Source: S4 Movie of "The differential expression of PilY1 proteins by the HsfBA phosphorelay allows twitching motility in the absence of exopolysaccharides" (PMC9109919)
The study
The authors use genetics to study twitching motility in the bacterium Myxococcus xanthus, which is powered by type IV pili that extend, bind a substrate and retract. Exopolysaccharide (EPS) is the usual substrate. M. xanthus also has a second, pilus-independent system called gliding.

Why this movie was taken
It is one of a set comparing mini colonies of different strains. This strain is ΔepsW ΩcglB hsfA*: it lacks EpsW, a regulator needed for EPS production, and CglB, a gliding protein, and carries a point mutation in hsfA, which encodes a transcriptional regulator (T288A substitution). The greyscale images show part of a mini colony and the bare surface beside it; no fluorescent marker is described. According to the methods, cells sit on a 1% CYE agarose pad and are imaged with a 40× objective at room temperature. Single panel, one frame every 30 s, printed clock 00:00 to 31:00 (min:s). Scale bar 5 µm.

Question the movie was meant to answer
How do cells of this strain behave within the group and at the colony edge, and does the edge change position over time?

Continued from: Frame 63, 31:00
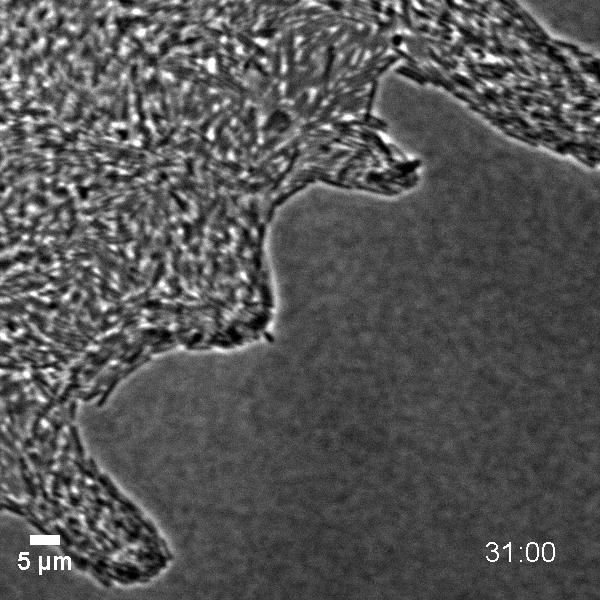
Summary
M. xanthus* twitches when type IV pili extend, bind a substrate, usually EPS, and retract. Without EpsW, EPS should be scarce (PMC4671073), and without CglB gliding is disabled, so pili pulling on neighbouring cells are the most likely motor here, though the movie shows no pili.

Rods rearranged inside the colony throughout, forming and losing aligned bands within minutes. The edge began as shallow lobes (00:00) and became fingers. The lowest lobe's tip moved about 25 µm by 31:00, a fairly steady 0.8 µm/min. The uppermost lobe crept until about 17:30, then sped up to nearly 3 µm/min between 20:00 and 25:00; it moved at least 25 µm and reached the field limit by 26:30. The middle lobe gained only about 10 µm. The notch, slow at first, filled with rods from about 23:00, merged with the bundle below it by 28:00 and was advancing 1–2 µm/min at the end. Meanwhile, the clefts beside the lobes hardly moved. This is far too much for cell growth alone in half an hour; the fixed clefts, and agarose texture that shifts by only about 1 µm, rule out stage drift.

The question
The movie answers the descriptive question clearly. Cells move actively within the group, and the edge advances unevenly, as packed lobes; compare 00:00, 12:30, 21:00 and 31:00. No cell is clearly seen leaving the group. A rod protruding at 19:30 was absorbed by 22:30; the one at the notch corner at 31:00 appears attached, but the movie ends before its fate is known.

The companion movies sharpen this. In the ΔepsW ΩcglB parent (S1), rods also rearrange inside the colony, more slowly, but most of the edge stays within a few tenths of a micron for 31 minutes and the rest shifts by about 1 µm. Interior motion is therefore not what the *hsfA* mutation adds; spreading of the edge is the clear difference. Without pili (ΔpilA ΩcglB, S2), packed cells stay put for the 5 minutes shown, so the motion most likely needs pili. The *hsfB and *pilW1 suppressors (S3, S6) also spread as fingers, so this form of spreading is not special to *hsfA*. Each comparison rests on one movie, S2 is short, and pili, EPS and any substitute substrate remain invisible. A ΔpilA version of this same strain would test the motor directly.

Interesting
First, the clefts stay nearly fixed while fingers lengthen beside them (00:00–31:00). Local adhesion or surface liquid may pin the margin there. The fixed positions are clear; the cause is uncertain. Changing agarose wetness or stiffness and imaging adhesive material could test it.

Second, the notch changes from slow to spreading from about 23:00, after a broad arch of rods forms behind it and loosens. Local supply may decide which edge advances. The switch is clear and the timing suggestive, but cells could not be followed into the notch. Mixing in a few fluorescent cells and tracking them would measure this flow.

Third, protruding rods are held or absorbed, while flat side-by-side patches persist longer than crowded areas. Cells may need neighbours, perhaps overlapping ones, as a pilus substrate. In other work, EPS-deficient cells moved by pili, even singly, on polystyrene under methylcellulose but not on soft agar (PMC3016331), so the surface also matters. I am moderately sure of the pattern, less of the reason. Isolated cells could be tested with and without purified EPS, alongside labelled pili and three-dimensional imaging.

